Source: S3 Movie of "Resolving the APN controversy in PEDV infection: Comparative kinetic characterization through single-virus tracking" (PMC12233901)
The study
The authors follow single fluorescent coronavirus particles on and in live pig intestinal epithelial cells (IPECs), and compare how several pig coronaviruses behave relative to porcine aminopeptidase N (pAPN), a cell-surface protein.

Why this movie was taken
It covers one of the compared viruses, swine acute diarrhea syndrome coronavirus (SADS-CoV). Red: virions whose lipid envelope is labelled with DiD. Green: fluorescent-protein-tagged pAPN, expressed from a plasmid. White: tagged clathrin (Cla, marker of clathrin-coated pits) in panel A, left, and tagged caveolin-1 (Cav1, marker of caveolae) in panel B, right. The panels are separate recordings, each with its own clock in seconds: both start at 0.0 s; in the last frame A reads 151.0 s and B 189.0 s. White arrows are drawn on the first frame. Live confocal imaging at 37 °C after virus was bound to cells at 4 °C; images were deconvolved/filtered. No scale bar is printed.

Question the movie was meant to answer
How does a SADS-CoV particle move over time, and does it associate with pAPN, clathrin or caveolin-1, and if so when?

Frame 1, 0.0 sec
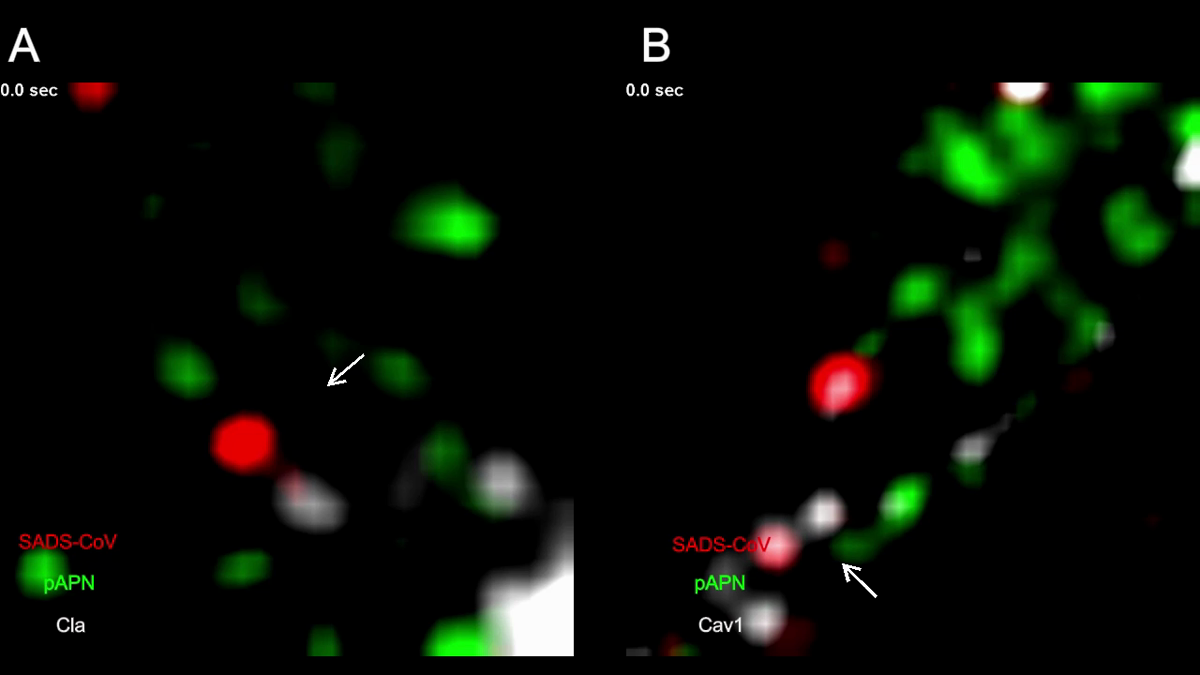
SADS-CoV is an enveloped coronavirus whose spike protein must attach to an intestinal cell and eventually drive fusion, often after the cell has swallowed the particle. Cells can internalise cargo through clathrin-coated pits, which in other cells typically assemble and pinch off within a minute or two, or through caveolae, Cav1-rich pockets that tend to be more stable. pAPN is a membrane peptidase that serves as the receptor for TGEV, another pig coronavirus; earlier work found that SADS-CoV does not require it. Binding in the cold holds virions at the surface, and warming permits uptake, so the recordings can test whether a particle stays with pAPN or with either coat protein.

At clock zero in the clathrin recording, the bright, compact DiD-labelled virion sits apart from the pAPN clusters; a clathrin structure lies beside it, touching only a faint DiD extension. In the caveolin recording, a virion already overlaps Cav1 and has a small pAPN patch at its edge, while a second DiD spot near the arrow also carries Cav1. Larger pAPN clusters lie mostly virus-free. Such overlap could be chance proximity below the resolution limit, so only shared movement would suggest real association, and one frame cannot show whether either virion is inside the cell.

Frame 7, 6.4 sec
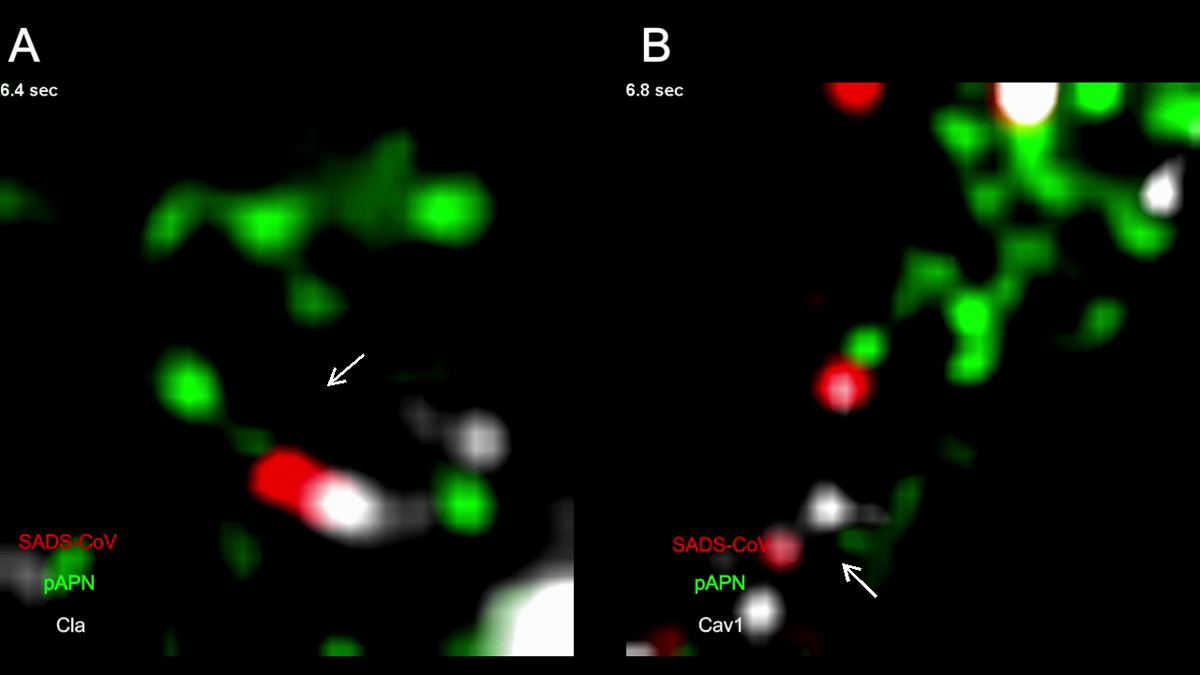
The SADS-CoV virion in the clathrin recording is now engaging the neighbouring clathrin structure. By 3.2 s the clathrin has closed in and brightened, and the DiD signal has stretched into it. By 6.4 s the overlapping pair has shifted together, which makes chance proximity less likely. The brightening probably reflects coat growth at a pit, but a pre-existing structure coming into focus would look similar. The stretched DiD could be a second, unresolved particle or motion during capture, and neither it nor the overlap shows that the virion has been internalised.

A thin pAPN strand touches the virion's opposite side, then shrinks to a small patch. pAPN also reorganises widely away from the virus, so this contact needs no specific binding.

In the caveolin recording, the upper virion barely moves and keeps its Cav1 signal, consistent with a stable caveola. Its adjoining pAPN patch becomes brighter but remains mostly beside it. The second DiD spot also stays put, with fluctuating Cav1 overlap.

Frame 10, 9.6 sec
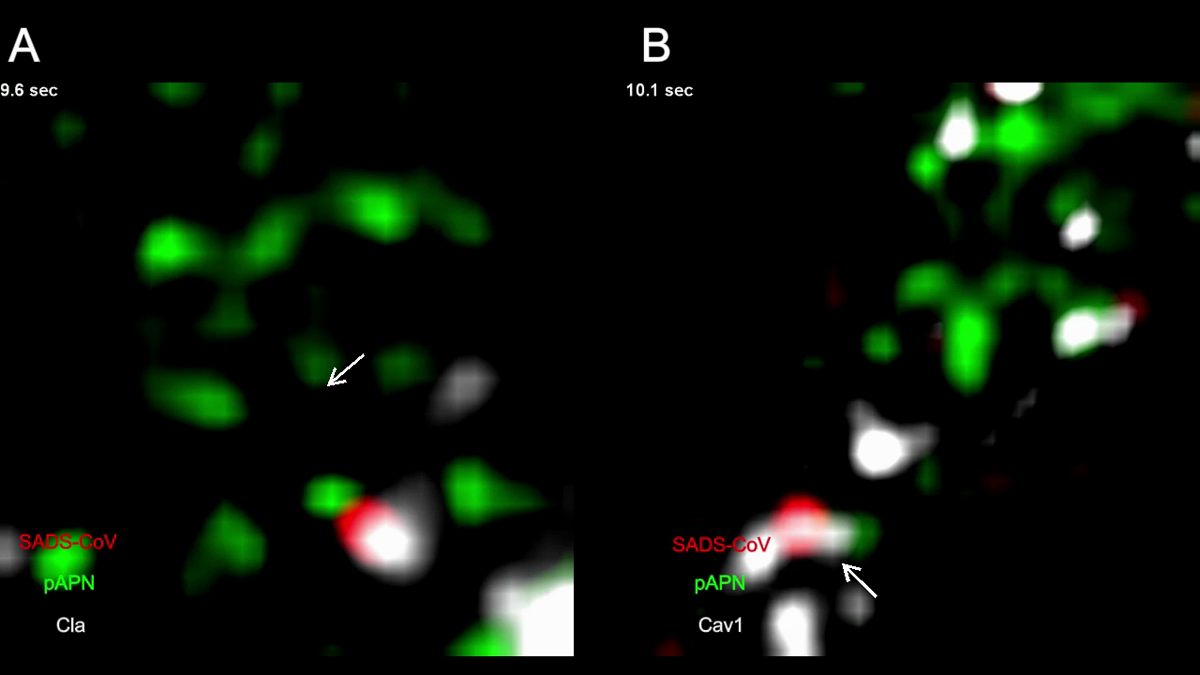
The clathrin-associated SADS-CoV virion is being drawn further into its coat or carried along with it: both have moved in the same direction since 6.4 s, and clathrin now covers more of the shortened DiD signal. This second shared displacement strengthens the case for a real association. The virion is probably seated in a pit, though a coated vesicle would look the same and scission cannot be seen. A compact pAPN patch now abuts the virion's free side, but it remains outside most of the overlap and could be passing by.

In the caveolin recording, the focal plane has probably changed: Cav1 signal doubles across the whole field while pAPN dims by about a third in the same step. The upper virion and its Cav1 vanish together, leaving only the pAPN patch near there, so their disappearance says little about how stable either contact was. The DiD spot near the arrow is brighter and embedded in elongated Cav1, with pAPN touching only the Cav1 end. It lies less than one virion width from the lower particle's last position and more than two from the upper one's, so it is probably the lower virion in better focus, although sampling every three seconds cannot exclude a jump by the upper one.

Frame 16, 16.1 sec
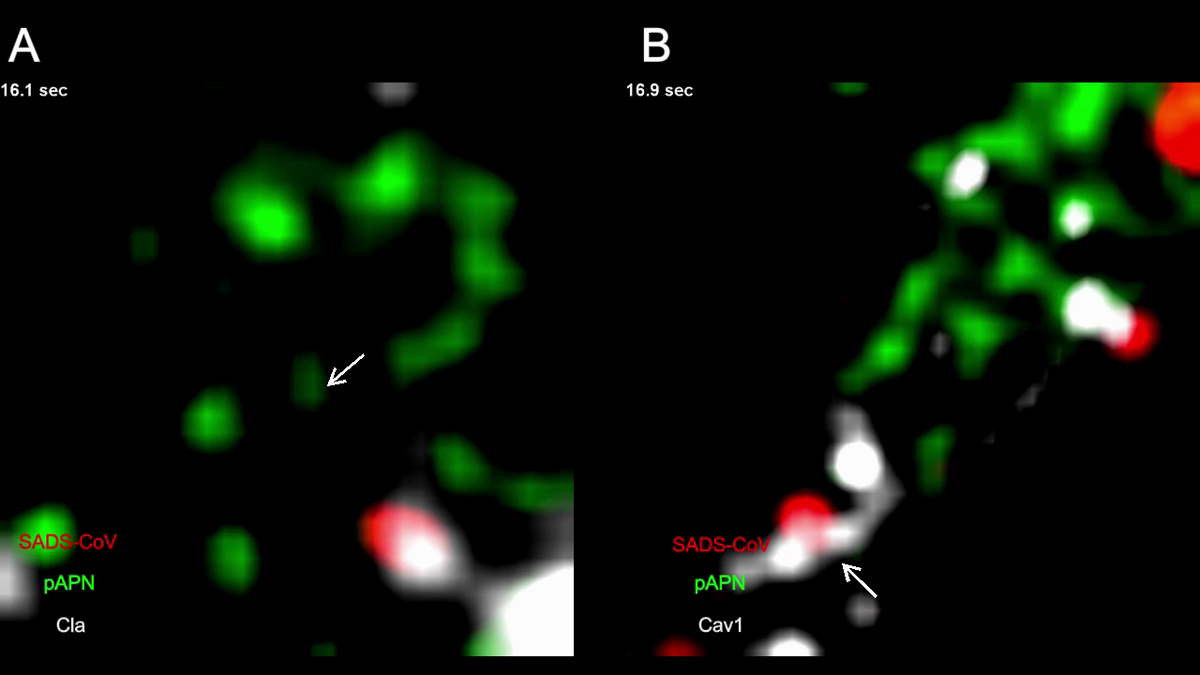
The SADS-CoV virion in the clathrin recording keeps its coat but loses its pAPN neighbour. At 12.8 s DiD and clathrin are nearly concentric and the pAPN patch has gone; by 16.1 s the pair has shifted together again, with DiD emerging on one side. This changing offset argues against steady burial in the coat, as I suggested earlier; a tilting pit or coated vesicle, or focus changes, could explain it. Clathrin now bridges toward a large neighbouring clathrin-rich mass, perhaps a plaque or endosomal region, though blur could join separate structures.

In the caveolin recording, the virion near the arrow holds its place while Cav1 around it remodels and links to a neighbouring Cav1 structure. The pAPN at the Cav1 end fades away, so Cav1 contact outlasts pAPN contact here too. A second DiD spot, at the tip of another Cav1 structure, brightens and shifts slightly with it, probably also a virion. The much larger DiD body entering nearby is probably an aggregate or virus-filled compartment.

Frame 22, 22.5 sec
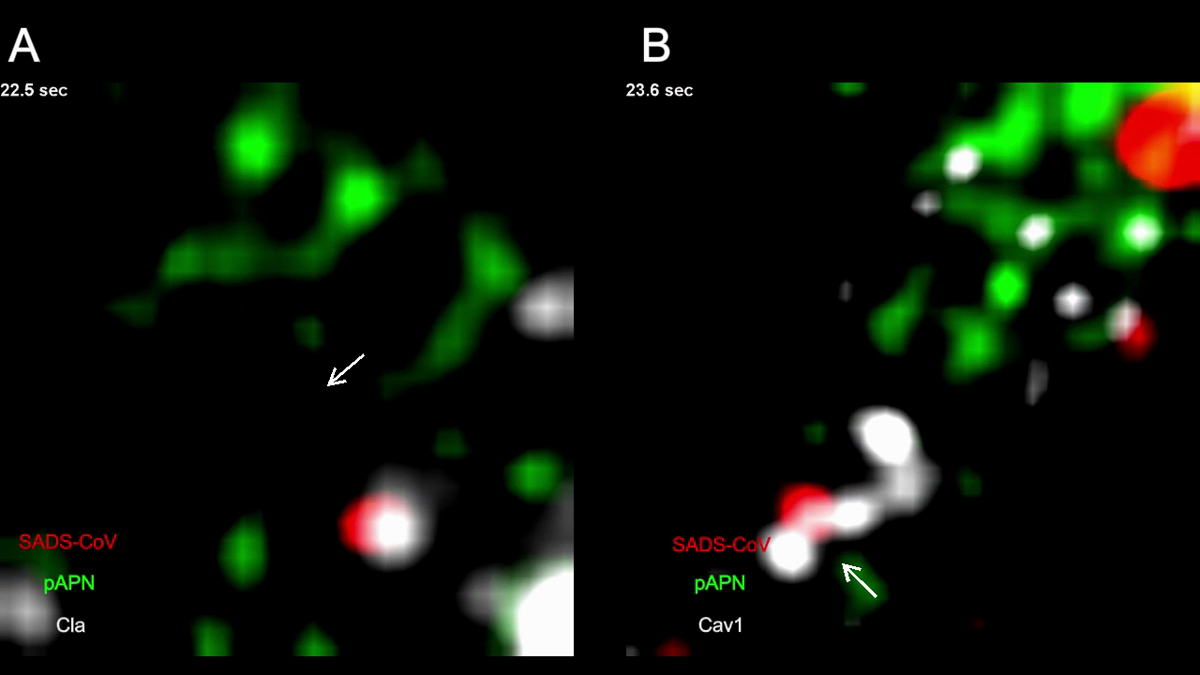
The SADS-CoV virion in the clathrin recording stays paired with a discrete clathrin structure. The bridge to the large clathrin mass is gone by 19.3 s, and virion and coat then shift together away from it. This weakens the idea of a lasting connection to a plaque or endosome. DiD still protrudes from one side, so the virion could be in a moving pit or coated vesicle, or simply attached beside one. The pair has no pAPN contact while pAPN strands rearrange elsewhere.

In the caveolin recording, the virion near the arrow stays almost stationary while its Cav1 neighbours separate and rejoin, suggesting clustered, shifting carriers more than one rigid structure. The other Cav1-linked virion dims as its Cav1 curves, then resolves into a spot on the virion and a separate one, through fission or focus change. A faint pAPN patch now touches it. The large DiD body moves further in, its edge overlapping pAPN. Cav1 also overlaps virus-free pAPN, so such overlap is not virus-specific.

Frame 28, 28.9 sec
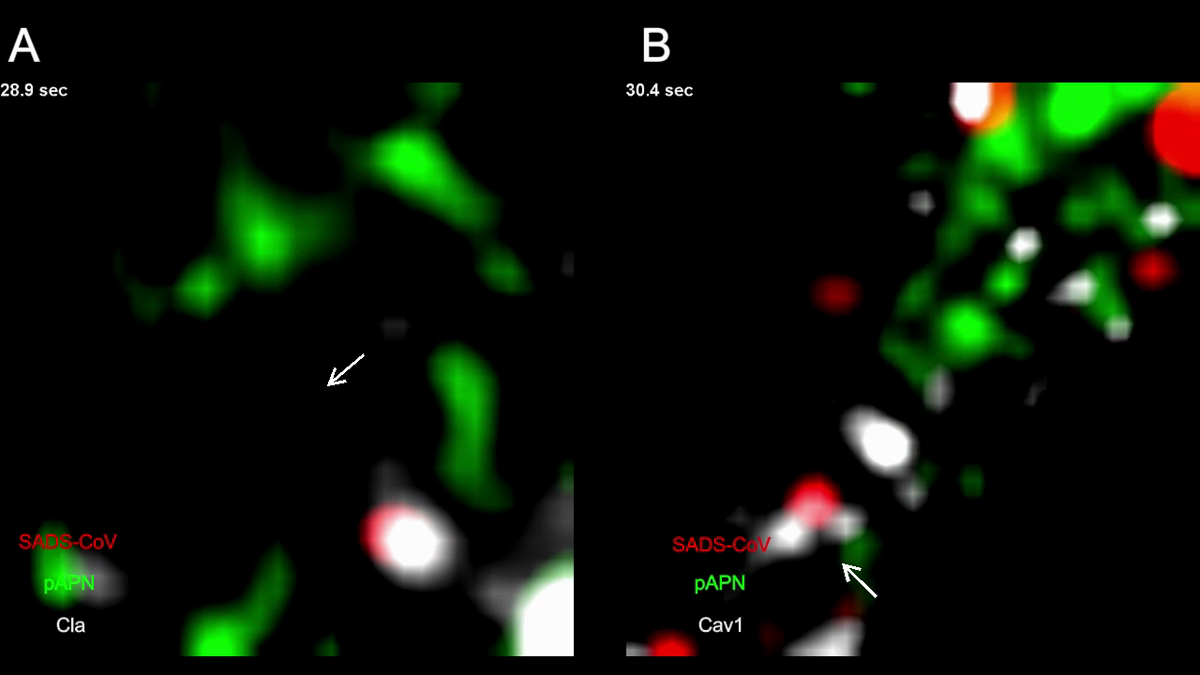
The SADS-CoV virion in the clathrin recording remains coat-associated, and the clathrin beside it enlarges and brightens by 28.9 s, leaving only a DiD crescent exposed. Coat growth around a pit would explain this, but so would a focus change or fusion with unresolved neighbouring clathrin. The exposed side has stayed the same since 22.5 s, so virion and coat are probably held in a fixed arrangement and move slightly as one, now back toward the large clathrin mass. A pAPN strand nears the coat's far side without reaching the virion.

In the caveolin recording, the virion near the arrow barely moves while Cav1 behaves dynamically: the link to the larger Cav1 structure breaks by 27.0 s, then the Cav1 under the virion fragments and recedes by 30.4 s. pAPN touches a Cav1 fragment only. A second bright DiD particle enters beside the large DiD body at 27.0 s, with Cav1 at its edge; by 30.4 s Cav1 covers much of it and pAPN overlaps one side, while the large body, at least twice a virion's width, draws back out of the field. The other Cav1-linked virion appears to leave its Cav1 and pAPN partners, unless a different particle has come into focus, so that association may be brief. Another DiD spot lies free of both markers.

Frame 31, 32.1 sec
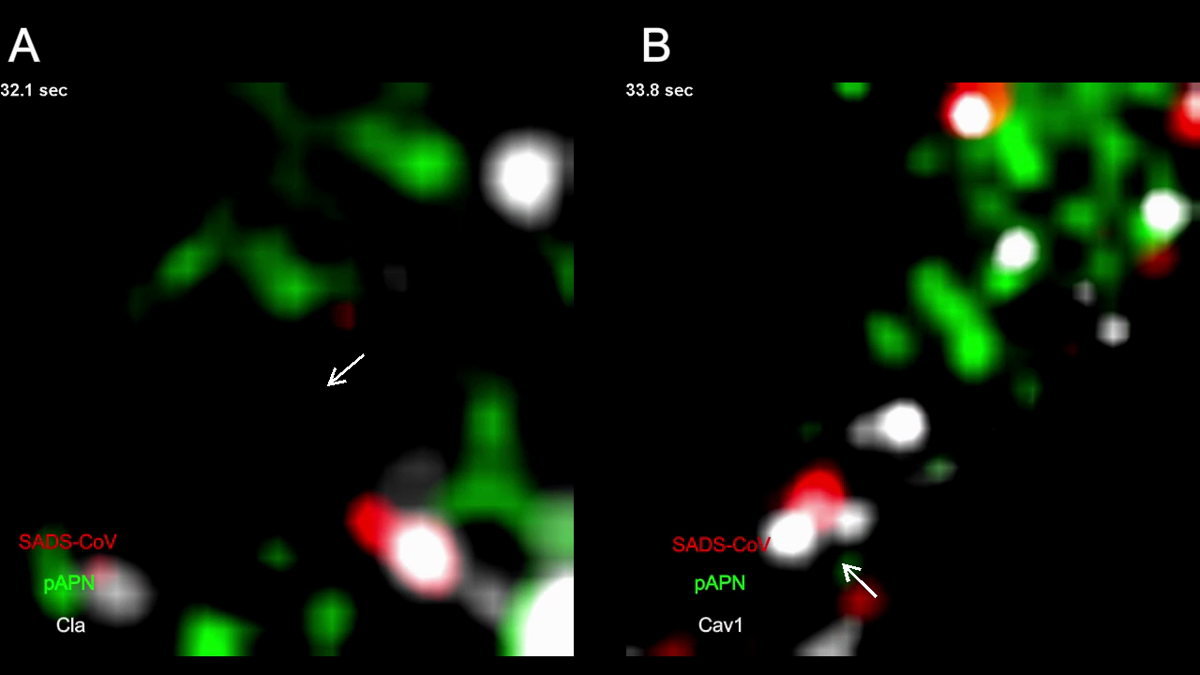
The SADS-CoV virion in the clathrin recording is loosening from its tight seat against the coat. By 32.1 s its DiD lobe has moved outward while the clathrin shifts the opposite way, so the fixed arrangement I inferred at 28.9 s does not hold. DiD also rims the coat, so some labelled membrane still lies with the clathrin. That fits a second, unresolved virion, or one particle moving during capture; stretching of a virion is less likely, and fusion or scission cannot be read from it. The pAPN strand has spread to the coat's far side, touching clathrin but not the exposed DiD lobe. Elsewhere, faint DiD appears beside pAPN and at another clathrin-pAPN pair, too weak to interpret yet.

In the caveolin recording, the virion near the arrow stays put while Cav1 beneath it brightens again as two spots. Its earlier fading was therefore not lasting loss, and probably reflected shifting carriers or focus. Nearby pAPN fades, while the free DiD spot disappears from view.

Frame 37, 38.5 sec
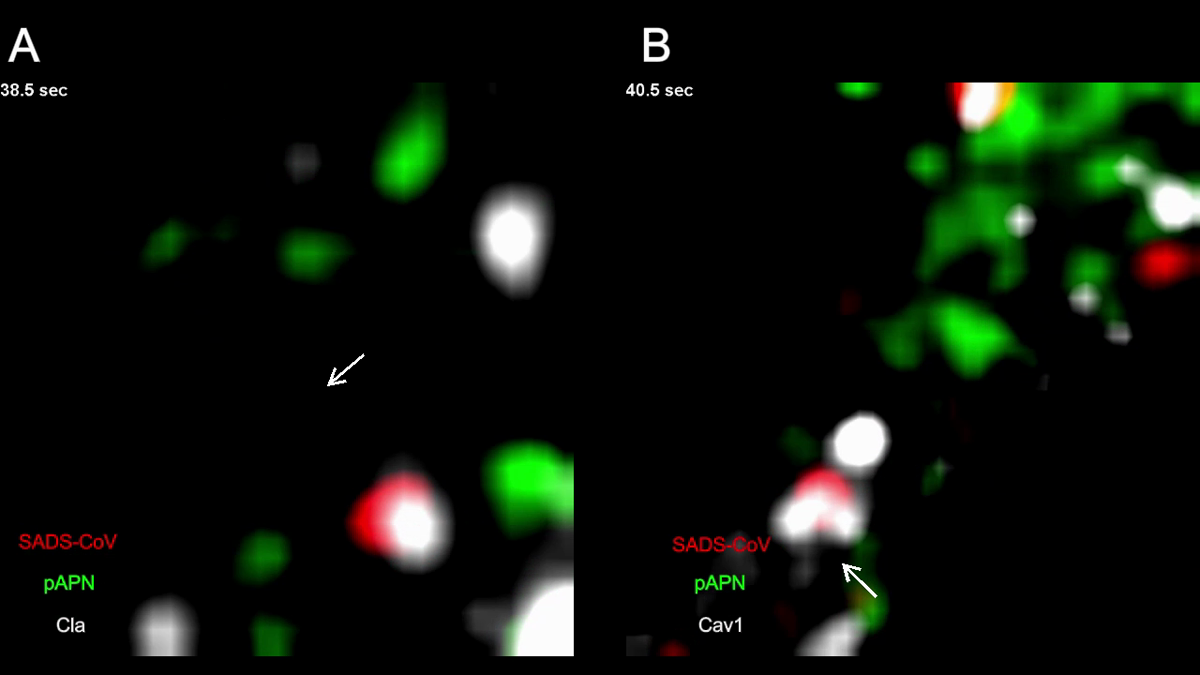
The SADS-CoV virion in the clathrin recording settles back against its coat, so the "loosening" I described at 32.1 s was only a brief change in arrangement. At 35.3 s DiD covers more of the overlap, and clathrin again bridges to the large mass. By 38.5 s the bridge has gone and virion and coat form a compact pair. Clathrin has now stayed with this virion for over half a minute, within the usual lifetime of a pit, but nothing shows scission or uncoating. The pAPN strand withdraws from the coat, which weakens any idea of a stable pAPN partner. The faint DiD signals beside pAPN also disappear.

In the caveolin recording, the virion near the arrow stays put while its two Cav1 spots merge, then form a two-lobed cup around its lower side. The larger Cav1 structure moves in until it touches the cluster, probably a mobile carrier docking or passing. Nearby, pAPN appears over a fading DiD spot, a weak overlap. The large DiD body has left the field; the second DiD particle, little bigger than a virion, remains and overlaps both Cav1 and pAPN. Another DiD spot brightens away from Cav1.

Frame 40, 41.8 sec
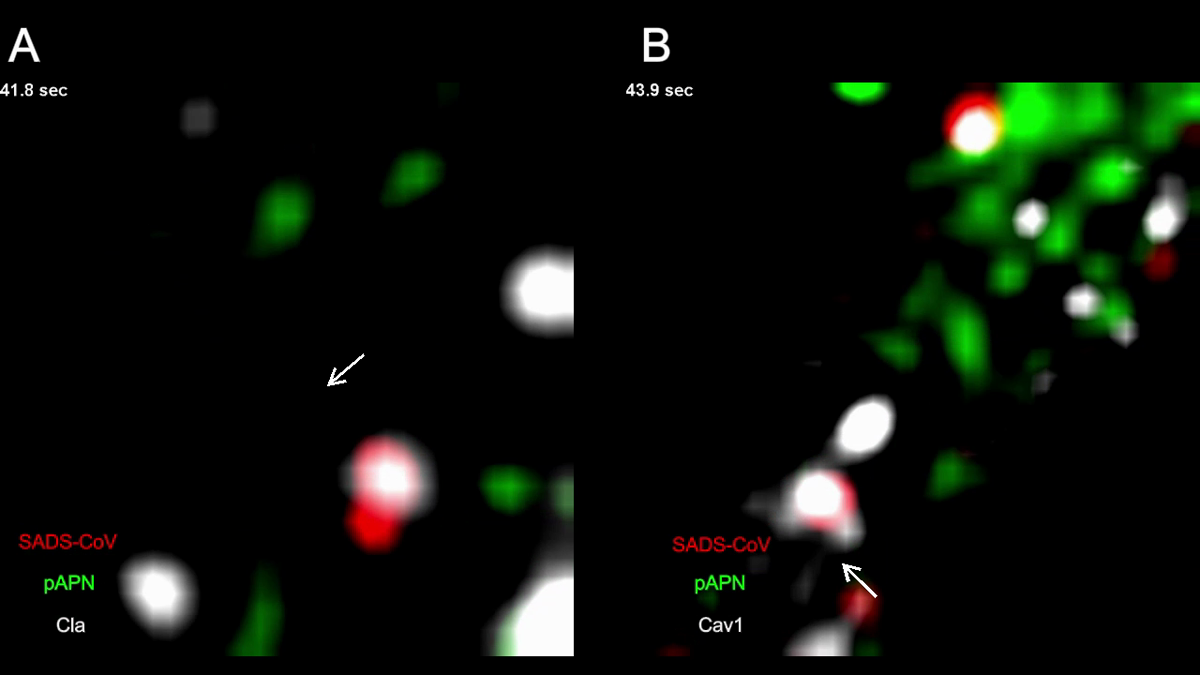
The SADS-CoV signal in the clathrin recording now looks more like two particles than one stretched virion. The coat and the DiD within it shift together away from the large clathrin mass, while the exposed DiD lobe barely moves and is left at the coat's edge. Clathrin now surrounds the covered portion, as expected if one virion sits in a pit or coated vesicle with a second tethered beside it, although one particle moving during capture remains possible. My "compact pair" at 38.5 s was therefore probably an unresolved arrangement. pAPN touches neither part.

In the caveolin recording, the virion near the arrow stays put as its two-lobed Cav1 cup becomes one bright spot over it, with fainter Cav1 around; the larger Cav1 structure draws slightly away but remains joined by a thin link. The lower DiD spot brightens as pAPN over it vanishes, so that overlap was transient. The second DiD particle, now fully in view and virion-sized, encircles a compact Cav1 centre, with pAPN overlap reduced to one side. It is probably another virion held in or over a Cav1 structure.

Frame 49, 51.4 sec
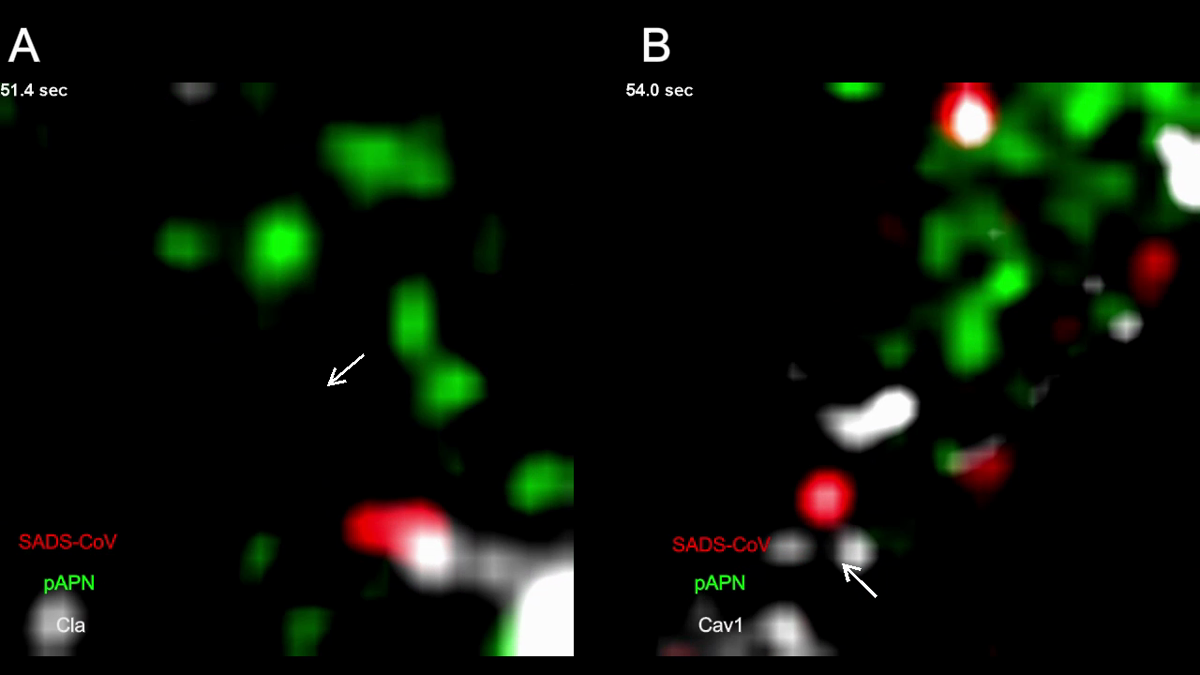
The SADS-CoV assembly in the clathrin recording turns and travels with its coat. Between 45.0 and 48.2 s both move toward the large clathrin mass, and the exposed DiD lobe swings round while staying joined to the covered part. That following motion corrects any impression at 41.8 s that the lobe was being left behind: two linked virions fit best, though one particle moving during capture remains possible. Clathrin dims, brightens, then shrinks and bridges to the mass again by 51.4 s, exposing more DiD. Partial uncoating or docking could explain this, but earlier bridges broke within seconds. pAPN approaches without touching DiD.

In the caveolin recording, the virion near the arrow keeps its place as Cav1 slides to one side, then separates into surrounding pieces, leaving only weak central overlap by 54.0 s. Because Cav1 returned after an earlier loss, this is not yet release. The other virion-sized DiD particle keeps its Cav1 centre as both move slightly together, while its pAPN overlap grows until 50.6 s, then fades, so Cav1 is its steadier partner.

